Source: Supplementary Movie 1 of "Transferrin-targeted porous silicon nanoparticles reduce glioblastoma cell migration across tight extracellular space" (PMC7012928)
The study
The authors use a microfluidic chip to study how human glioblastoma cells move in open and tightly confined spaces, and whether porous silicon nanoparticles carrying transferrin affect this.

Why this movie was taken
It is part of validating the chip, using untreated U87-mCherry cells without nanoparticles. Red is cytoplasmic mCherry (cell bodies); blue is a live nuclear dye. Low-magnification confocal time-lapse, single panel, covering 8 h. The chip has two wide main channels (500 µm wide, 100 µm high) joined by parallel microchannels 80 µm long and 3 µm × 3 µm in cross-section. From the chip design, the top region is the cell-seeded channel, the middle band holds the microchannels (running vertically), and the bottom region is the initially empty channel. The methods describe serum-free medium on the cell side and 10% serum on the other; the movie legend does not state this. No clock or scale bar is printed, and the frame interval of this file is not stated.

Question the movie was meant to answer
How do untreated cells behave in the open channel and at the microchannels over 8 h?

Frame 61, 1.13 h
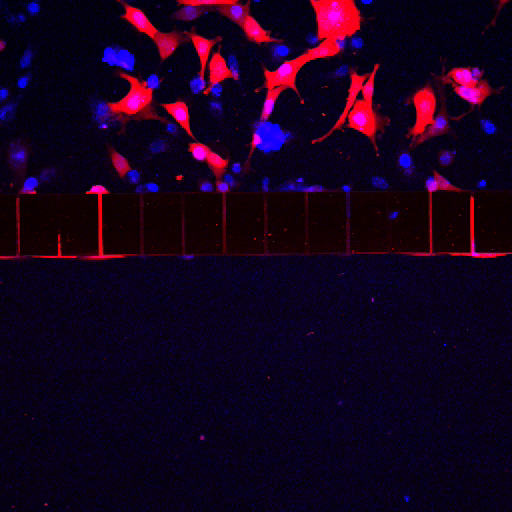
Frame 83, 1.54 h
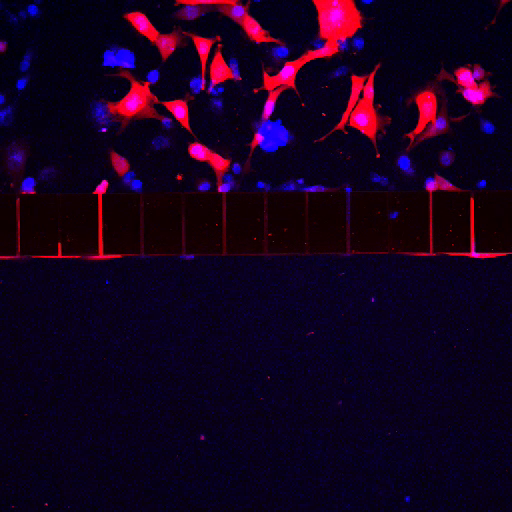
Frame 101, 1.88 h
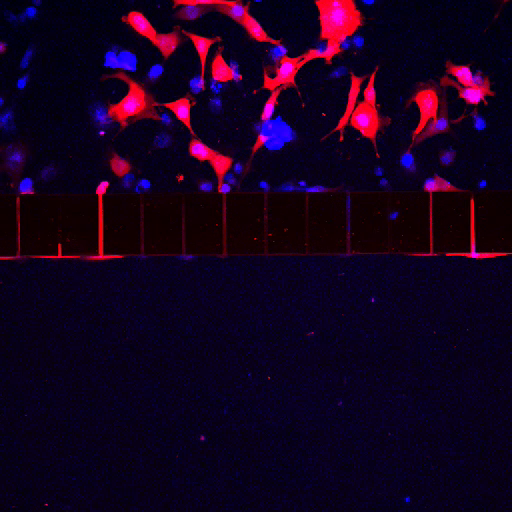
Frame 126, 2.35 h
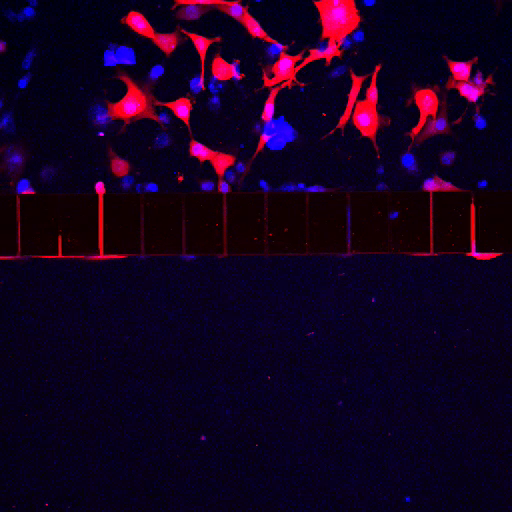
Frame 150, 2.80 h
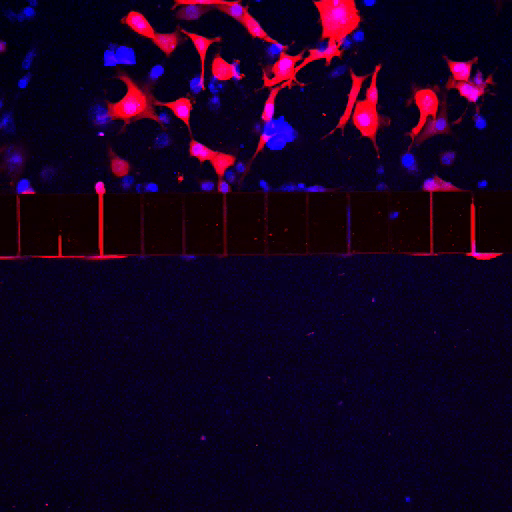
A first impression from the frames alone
A nucleus squeezes into a 3 µm channel within about 2 h, then stays at the exit for almost 5 h as a streak about 50 µm long. The bead of nuclear dye at the mouth disappears as a continuous streak grows inside. The streak then moves as one body and its front reaches the exit by 3.26 h. From then to 8.00 h the rear advances only by roughly 10 µm, with only a small nuclear-dye foot at the exit. Entry is usually treated as the costly step, because the nucleus must deform, and release should help it relax. Here leaving is slower than entering. Possible causes are plastic chromatin or lamin deformation, envelope rupture, loss of pull because the front is poorly attached, or death during transit. The movie does not separate these.

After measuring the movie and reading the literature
A squeezed cancer-cell nucleus lingers at a tunnel exit
One brain-tumour cell's nucleus became a thread about 40-50 µm long inside a 3 µm tunnel, reached the far end and was still mostly inside when filming stopped, while one neighbour's nucleus left slowly but fully and others waited at the entrances.

A glioblastoma nucleus must squeeze through a channel 3 µm square and 80 µm long to cross this chip. What cannot be tested comes first: the ninth nucleus had already entered about 19 µm at frame 1 and had not left by the last frame, so its entry and exit times cannot be compared, and no marker reports rupture, death or force.

What is seen, in 1 of 1 nucleus followed from mouth to exit, matches the first reader. The dye leaves the mouth by 1.88 h, forms a streak about 50 µm long by 2.35 h and reaches the exit at about 3 h. The rear then creeps about 10 µm, stops at about 5.65 h and slips back about 5 µm; only a fifth of the dye is outside at the end. Drift, saturation, bleaching and bleed do not explain it. Against a perfect record, summed dye fell 28% on entry. Times assume 8 h; 18 images at the 20 min stated in Methods would make every duration about 30% shorter.

The proposed rule, that leaving is slower than entering, does not hold up. Nuclei occupy the entrances of channels 3 and 7 in 18 and 17 of 18 images, and of channels 6 and 11 in all 18 though merged with neighbours. Only 1 other nucleus, in channel 12, can be watched leaving. It was 54% outside at the start, took most of the movie and got out, but stayed elongated along the wall. It repeats slow exit, not the stall, and does not show shape recovery.

The likeliest account, inferred, is the slow and hesitant crossing the authors describe: most cells took 8 h, with wide variation and back-and-forth movement. A thin front outside gives little visible anchorage. A further candidate comes from Supplementary Fig 2A: the two channels begin mixing at about 5 h and are 80-87% equal by 8 h, near when the rear stops. Yet movement was already small at 3.3-4.2 h, and channel 12 completed its exit at about 7 h.

The paper shows elongated nuclei in fixed cells (Fig 5B) but plots no exit stall. Cells that enter fully and fail to leave are known. HT1080 nuclei speed up when their rear is released; here the rear never was. What remains new is a single position-time trace, worth counting across many nuclei.

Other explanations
1. Loss of the serum gradient: about 20% as a contributor. Supplementary Fig 2A shows the channels mixing from about 5 h and 80-87% equal by 8 h, near the time the rear stops and slips back. AGAINST: little rear movement already at 3.3-4.2 h, and channel 12 finishes exiting at about 7 h. Untested in this chip.
2. Wall stain, codec or bleed: about 3%. The rear clears and bleed is at most about 3%, though the channel 12 trace shows bleed does occur.
3. Envelope rupture or leaked DNA: about 10%, untested. The 28% fall in dye at entry is against strict conservation, but focus, threshold and stacking at the 100 µm deep mouth could cause it.
4. Dying cell: about 12%, untested. Continued movement and foot growth speak against it.
5. Lasting chromatin or lamin change: about 10%, untestable while the walls still hold the nucleus. Channel 12's released blob is still elongated, about 22 x 8 µm, so it does not show shape recovery; the bright wall line may exaggerate this.
6. Two nuclei in file: about 5%; the profile is continuous.
Rivals overlap and need not sum to 1.

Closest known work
Nearest opened: PMC7012928 (source; same cells and chip): slow, variable, oscillating crossing and elongated nuclei in fixed cells. Left as new: one position-time trace of a nucleus stalled at the exit.
PMC2806915 (opened): Panc-1 'invasive' cells enter fully then stop or turn; cells still inside at 16 h were excluded. Same class, wider channels, no nuclear exit trace.
PMC11806051 (opened): MDA-MB-231 'invading' cells enter and do not leave; nuclei elongate in 3 µm wide channels. Different cell and 11 µm height.
PMC6627020 (opened): HT1080 nuclei delay in phases I-III and speed up with recoil at rear release. Contrast, but in channel 9 the rear was never released.
PMC5896979 (opened): whole constriction-transit times, longer with more lamin A.
PMC7577492: abstract only. PMC4567073 and PMC6563141: opened by keyword, nothing useful returned. Monzo et al.: only as cited in the source.

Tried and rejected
Drift (about 2 px down, 1.5 px right; corrected), progressive bleaching, saturation, stain and red bleed as the source of the streak. Withdrawn after the check: that channel 12 shows a compact, recovered nucleus (its blob stays about 22 x 8 µm), and that nuclei in channels 3 and 6 were proven the same throughout. Also, 54% of channel 12's dye was already outside at the first image, so it is not a matched comparison. Faint blue in channels 1, 4, 5, 8, 10 and 11 was not scored. A rear threshold of 250 breaks up in some images.

